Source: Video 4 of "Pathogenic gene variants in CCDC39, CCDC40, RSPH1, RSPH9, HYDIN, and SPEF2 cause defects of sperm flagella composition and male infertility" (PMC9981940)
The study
The authors examine semen and airway cells from men with primary ciliary dyskinesia or infertility who carry variants in genes for parts of the axoneme, the microtubule core of cilia and sperm flagella. They use semen analysis, high-speed video, immunofluorescence and electron microscopy.

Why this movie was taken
It is one of a set of sperm videos from men with different gene variants. It should show sperm from a man with variants in RSPH1, which encodes a radial spoke head protein of respiratory cilia. From the order in the text he is probably OP-3257 II1 (homozygous c.680dup, a frameshift); the file has no descriptive caption, so the individual is not certain. The sample is 10 µl of liquefied ejaculate at 37°C, filmed at ×20 or ×40 (which one is not stated). Single greyscale panel of transmitted light, no fluorescent marker. There are 130 frames of 720 by 480 pixels; frame interval and scale are not given.

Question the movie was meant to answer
Do the sperm of this man move, and if so, how do their flagella beat and how do the cells travel?

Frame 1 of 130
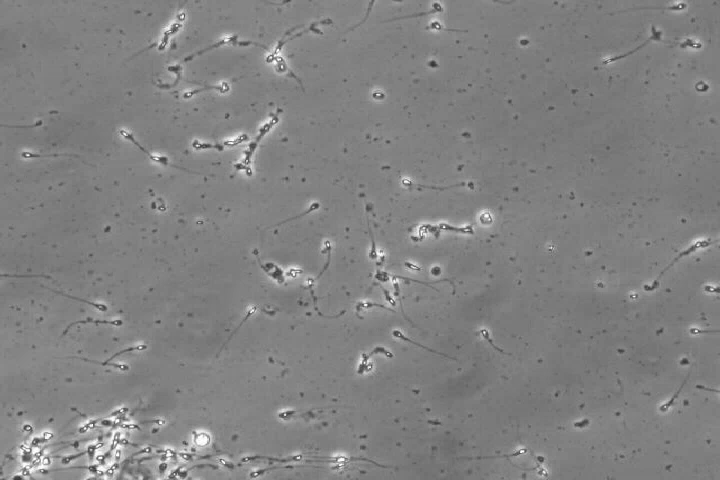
These are human sperm in liquefied semen: each has a compact head carrying the DNA, a midpiece packed with mitochondria, and a long flagellum built around the axoneme, nine microtubule doublets surrounding a central pair. Dynein motors burn ATP to slide the doublets against each other, and anchoring of the doublets turns the sliding into bends. Radial spokes, whose heads face the central pair, help decide which dyneins act when, so that bends travel from midpiece to tip and push the cell forward. RSPH1 belongs to the spoke head in respiratory cilia, and its loss there is known to disturb the beat. The movie asks whether the sperm flagellum depends on it too.

This man's testis has assembled flagella: many cells carry a single, slender tail many head lengths long, not a stump or coil, although light microscopy cannot reveal spoke or central-pair defects. Most free tails lie straight or in one shallow curve. That would fit inactive flagella, but also a moment within a low-amplitude beat, so one still cannot settle motility. Some sperm are stuck to debris or other cells, and a dense group has gathered at one edge of the field. Attachment could restrain even a working flagellum, so the free sperm are the fairest test.

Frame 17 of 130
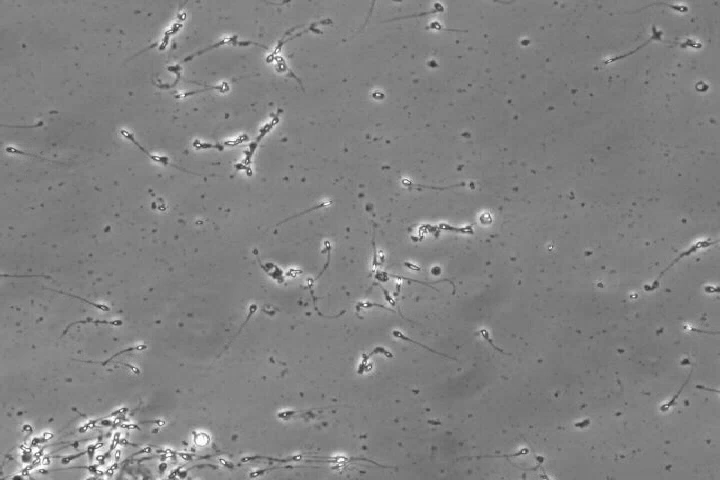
Some of this man's sperm are motile: their dyneins are producing bends that drive them forward, so the straight tails seen at first did not mean that all flagella were inactive. Several free cells advance headfirst by roughly one to two head lengths, including one at the left edge and one above the central debris. They travel in different directions while neighbouring debris stays put, which rules out fluid drift.

Another free sperm, beside a small particle, keeps its head almost in place while its tail bends near the midpiece and straightens again, so its flagellum beats with little or no progress. Its head also changes from bright and narrow to darker and rounder, probably because the flattened head rolls, though a focus shift could contribute.

Other free sperm barely change, so motility is mixed. These movers' axonemes can evidently coordinate sliding into propulsion, perhaps because another spoke-head protein, such as a testis paralogue, covers for RSPH1. Without the frame interval, speed and beat frequency remain unknown.

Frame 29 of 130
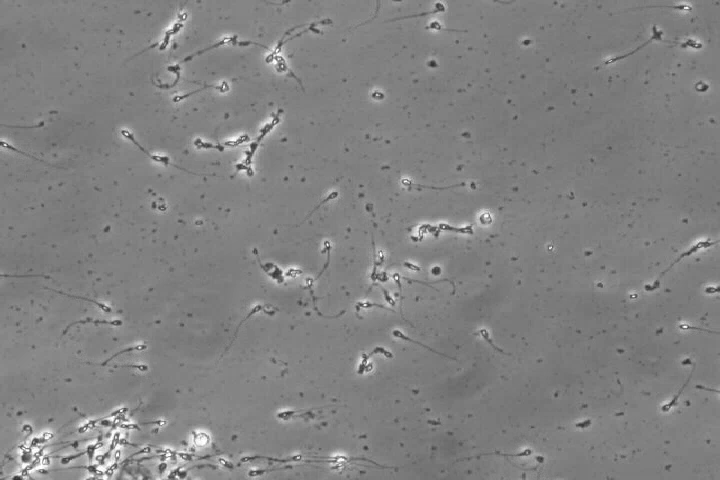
The motile sperm keep converting dynein-driven sliding into slow headfirst travel, so their propulsion is sustained and not a single twitch. The free cell above the central debris gains roughly another head length and turns onto a steeper heading. Its head goes from bright and narrow to darker and broader midway, probably because the flattened head rolls, as healthy sperm do when the beat has a three-dimensional component. The left-edge cell also advances about a head length, and the right-hand cell about half of one the same way, while one cell of the lower-left pair straightens and moves about half a head length in the opposite direction; no single current would carry them so. That cell's neighbour stays put.

In the central clump, one sperm works its head about a head length around the debris, so contact with debris does not stop it. The sperm beside the small particle bends at the neck and swings its head toward the particle while barely advancing; weak thrust or adhesion could explain this.

Several free cells, including one below the central debris, remain still. If filming was near video rate, which is a guess, the movers are sluggish.

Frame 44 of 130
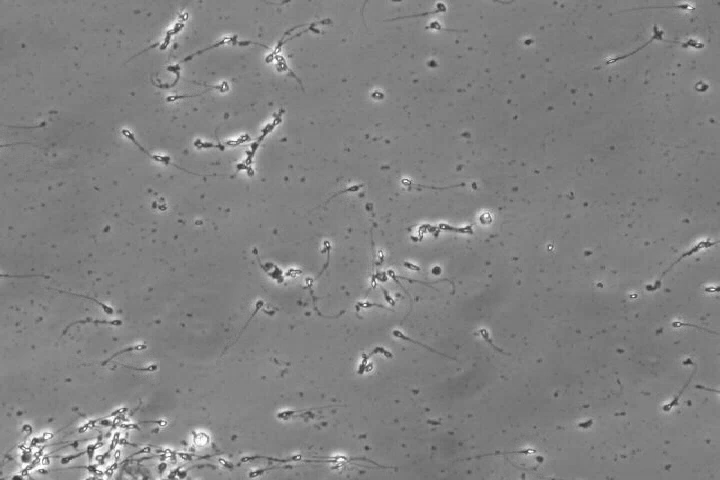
The motile sperm still convert dynein-driven bending into travel, and the free cell above the central debris shows how unevenly. Its head gains little at first while the tail bends sharply at the neck; then the head swings round, the tail straightens, and the cell glides on, about two head lengths in all, on a shallower course that undoes its earlier turn. Asymmetric bends on alternating sides could produce this wandering path. The head flips between bright and dark again, consistent with repeated rolling.

The left-edge cell swims headfirst out of view. The right-hand cell advances most of a head length in the same direction, and the mover in the lower-left pair gains about as much in the opposite direction. The sperm in the central clump slides on past the debris by nearly a head length, and one near the lower right edge begins to advance too, by about half a head length.

The sperm beside the small particle swings and straightens but barely progresses, so its dyneins work without useful thrust or against a tether. Several unattached sperm remain still, so motility stays mixed.

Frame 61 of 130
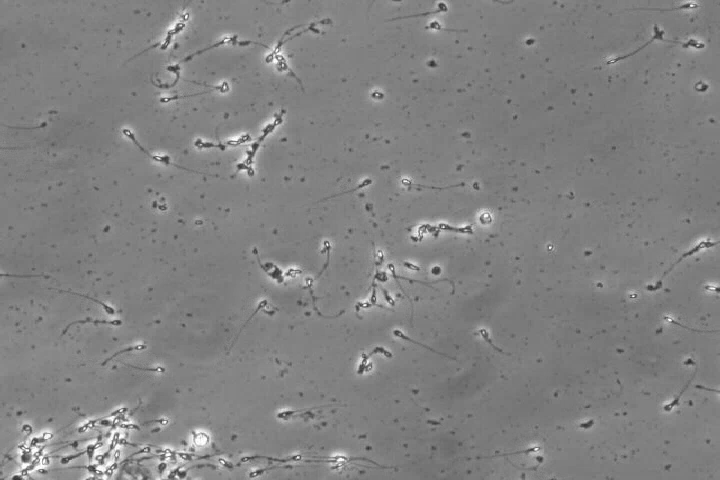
The same mixed population persists: the motile sperm sustain slow propulsion, while others remain still. A sperm in the central clump is now the fastest, sliding headfirst about one and a half head lengths with its tail following, so lying among debris does not always mean being tethered. The free cell above the central debris advances a little over one head length; its tail straightens, bows and straightens again as its head alternates between dark and bright, so bending and probable rolling continue. The lower-left mover and the right-hand cell gain about one head length or slightly less in roughly opposite directions while most debris stays put, a clear case against drift.

A second sperm in the clump bends and swings its head without leaving, so it beats but makes little headway. The sperm beside the particle left of centre bows its tail and gains about half a head length.

Human heads are about 4–5 µm long, so near video rate (still a guess) these movers cover roughly 6–12 µm per second, slow for human sperm. Their axonemes coordinate bending, but with modest thrust; that alone cannot implicate RSPH1.

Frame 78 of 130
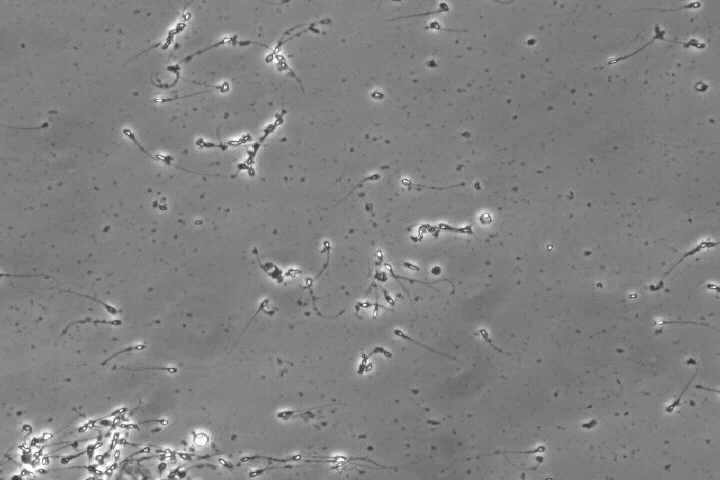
The motile sperm hold a steady, slow pace: over the same number of frames as before, the lower-left mover and the right-hand cell again each gain about a head length in opposite directions. Followed frame by frame, both tails bow and straighten several times, so the beat that generates their thrust continues. The free cell above the central debris gains slightly more, its head passing from dark to bright and back as the tail bends, consistent with continued rolling.

The sperm in the central clump remains the fastest: its head advances about one and a half head lengths, over a neighbour that lies across its path, and alternates between bright and dark, so contact there does not hold it. A sperm at upper left creeps headfirst by about half a head length, showing that motility grades down to very weak progress. The sperm beside the particle left of centre bows its tail with almost no advance.

The lower-left neighbour and the cell below the central debris remain still. They could be dead or have inactive axonemes; this movie cannot distinguish these, and a vitality stain would help.

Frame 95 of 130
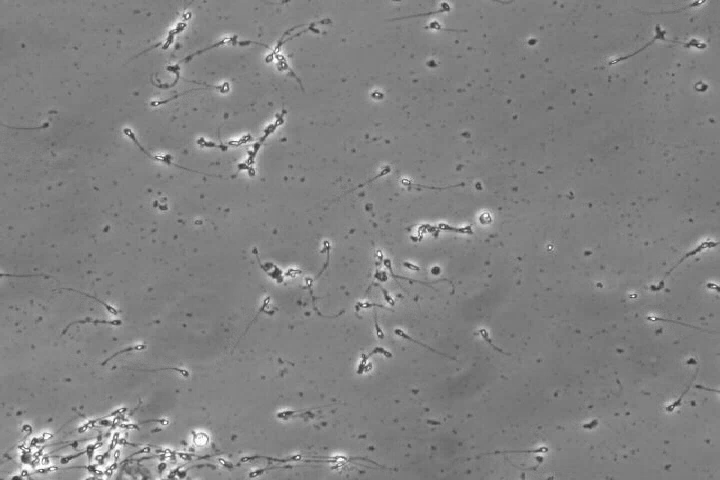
The sperm in the central clump now swims clear of its neighbours and stays the fastest mover. Its head advances just over one and a half head lengths away from the debris while its tail still trails across the other cells, and it alternates between bright and dark, consistent with the rolling inferred in the other movers.

The lower-left mover gains nearly one and a half head lengths, the free cell above the debris about one, and the right-hand cell about three quarters in roughly the opposite direction to the lower-left mover. Their flagella therefore sustain coordinated bending, with no sign of fading. At near video rate (still a guess), the clump sperm covers perhaps 10–15 µm per second, within the WHO slow progressive range.

The second sperm in the clump swings its head round by about a head length, so its flagellum bends strongly, yet it does not get away; its tail may be snagged. The upper-left sperm creeps on about half a head length, and the one beside the particle barely gains while its neck comes to lie across the particle. Several others stay still, so motility remains mixed.

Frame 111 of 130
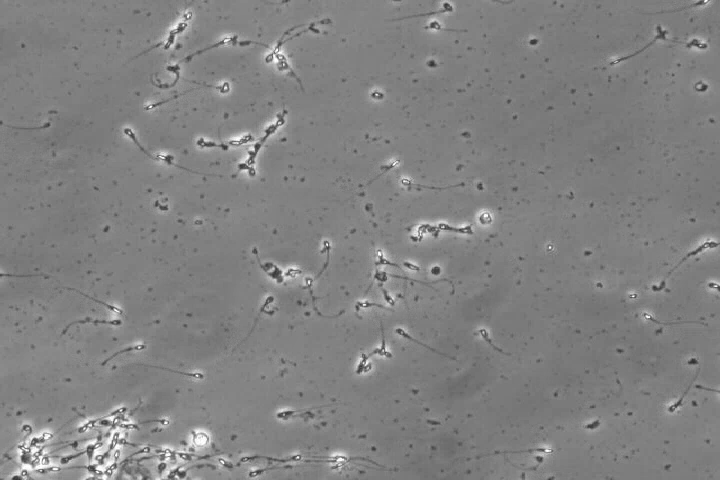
The fastest sperm meets an obstacle in the crowded semen and slows without stopping. Its flagellum carries it about one and three quarter head lengths in all: a little over one in the first half of the interval, until its head reaches a small cluster of cells below the central debris, and only about half as much afterwards, with the tail stretched out behind. The slowing begins at contact, so obstruction probably causes it and not failing dyneins.

The lower-left mover, unobstructed, gains a little over one head length. The free cell above the debris gains slightly more; its tail bows and straightens as the head goes dark, then bright, repeating the bend and probable roll. The right-hand cell makes a little over half a head length, even though some loose particles on that side drift slightly the other way, so it moves under its own power. The second sperm in the clump swings its head through roughly a right angle beside the debris without swimming away. The upper-left sperm creeps about three quarters of a head length, while the one beside the particle gains only about a third. Motility stays mixed and slow, with no general decline.

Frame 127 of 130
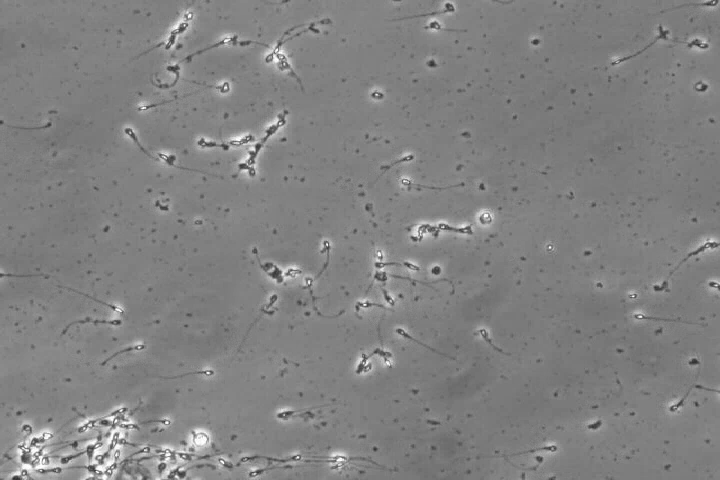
The fastest sperm works its way past the obstacle: its flagellum still drives it, and the head crosses the small cluster and emerges beyond it, gaining a little over one head length and brightening as it goes, while its tail passes from nearly straight to bowed. Contact slowed it without holding it, so dynein failure looks unlikely.

The free cell above the debris gains about one and a half head lengths, its head alternating bright and dark as the tail bends. The lower-left mover gains about one, and the right-hand cell slightly less in roughly the opposite direction as its bowed tail straightens. The upper-left sperm still creeps. The sperm beside the particle gains about half a head length and its head now lies beyond the particle, which argues against a firm tether.

So this man's sperm do move, but slowly and in mixed proportions. If he lacks RSPH1, the human sperm axoneme can coordinate propulsive bends without it, perhaps through another spoke-head protein. That would differ from mice, where the protein is reported to be essential for forming the sperm flagellum (PMC4049301). The still cells remain unexplained, and without the frame interval beat frequency cannot be given in hertz.

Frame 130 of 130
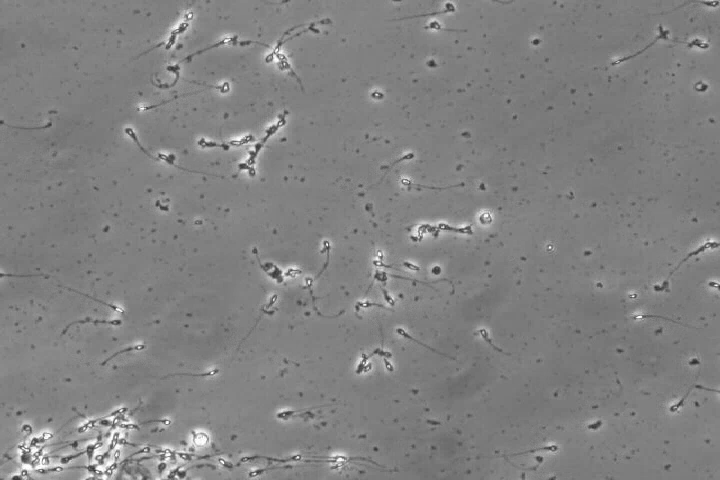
The motile sperm are still beating when the movie ends. These three frame steps are too short for much travel, but they show the flagella at work. The lower-left mover advances by about a quarter to a third of a head length while the shallow wave in its tail flattens and a new bend forms. The right-hand cell barely moves its head, yet its tail goes from straight to bowed, so dynein sliding is forming a bend before much displacement follows. The free cell above the debris edges forward with a dark head, and the fastest sperm creeps slightly farther past the small cluster.

The sperm beside the particle brightens its head without progress, consistent with rolling or tilting in place.

The bends build over successive frames instead of jumping between unrelated shapes, which would suit a slow beat if filming was near video rate; a camera that skipped whole beat cycles cannot be excluded. The still cells remain still, so the answer holds: mixed motility, with slow but coordinated propulsion in the movers.

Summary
Sperm swim when axonemal dyneins slide the microtubule doublets and the anchored flagellum turns that sliding into bends. Radial spokes normally help time the dyneins. This man's sperm build long tails, but only some propel themselves. By frame 29 a left-edge cell is swimming headfirst out of view, and single cells elsewhere advance in different directions. From frame 1 to 130, the free cell above the central debris, the lower-left mover and the clump sperm each travel roughly 9–11 head lengths. The right-hand and upper-left movers cover about half that, and slower cells near the lower right and upper right edges about three. Their tails bow and straighten as heads alternate between bright and dark, probably by rolling. The clump sperm moves from the start, clears its neighbours by frame 95, slows when it meets a small cluster near frame 103 and is past it by frame 130. A second clump sperm swings its head repeatedly but never leaves. The sperm beside the particle creeps about two head lengths overall and its head passes it, so a firm tether is unlikely. Other sperm stay still throughout. Propulsion persists to the end.

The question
The movie answers this partly. It shows clearly that some sperm move: frames 1, 29, 78, 111 and 130 show sustained headfirst travel. Opposite headings exclude drift as the explanation, although loose particles scattered over the field drift one way by about half to just over one head length, most on the right. The right-hand and upper-left sperm advance against that drift. Paths are fairly straight overall, with small turns, and tails show shallow bends. Near video rate (a guess), the faster cells average about 10 µm per second, slow for human sperm. Tail shapes change smoothly from frame to frame but show no steady period, so beat frequency and detailed waveform stay unresolved. If this man lacks RSPH1, sperm can propel themselves without it; the movie cannot show whether that loss causes the slowness or the still cells. In mice the protein is reported to be essential for forming the flagellum (PMC4049301), while a 2019 review lists one infertility report for human RSPH1 variants (PMC7256033).

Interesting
Head brightness alternates in most movers (frames 1–130); the free cell's head flashes bright about every 12–18 frames. Rolling is likely, which would mean a three-dimensional beat survives; focus changes could contribute, so confidence is moderate. High-speed, multi-plane imaging of swimming sperm would test it, with staining for RSPH1 and other spoke-head proteins to ask what supports the beat.

Several free-looking sperm hold position while some nearby particles drift. They may be stuck to the glass, so stillness need not mean a dead axoneme. Confidence is low to moderate: most small particles also hold still, and the drifting ones may lie at another depth. Non-stick chambers, a vitality stain and ATP-reactivated demembranated sperm would separate adhesion, death and axonemal failure.

Many sperm sit in clusters, including a dense lower-left group and chains with debris. This could be antibody-driven agglutination, sticky semen or aggregation of poorly motile cells, and might lower apparent motility. The clustering is certain, its cause is not. Antibody testing, and washed sperm compared with raw semen and controls, would help.

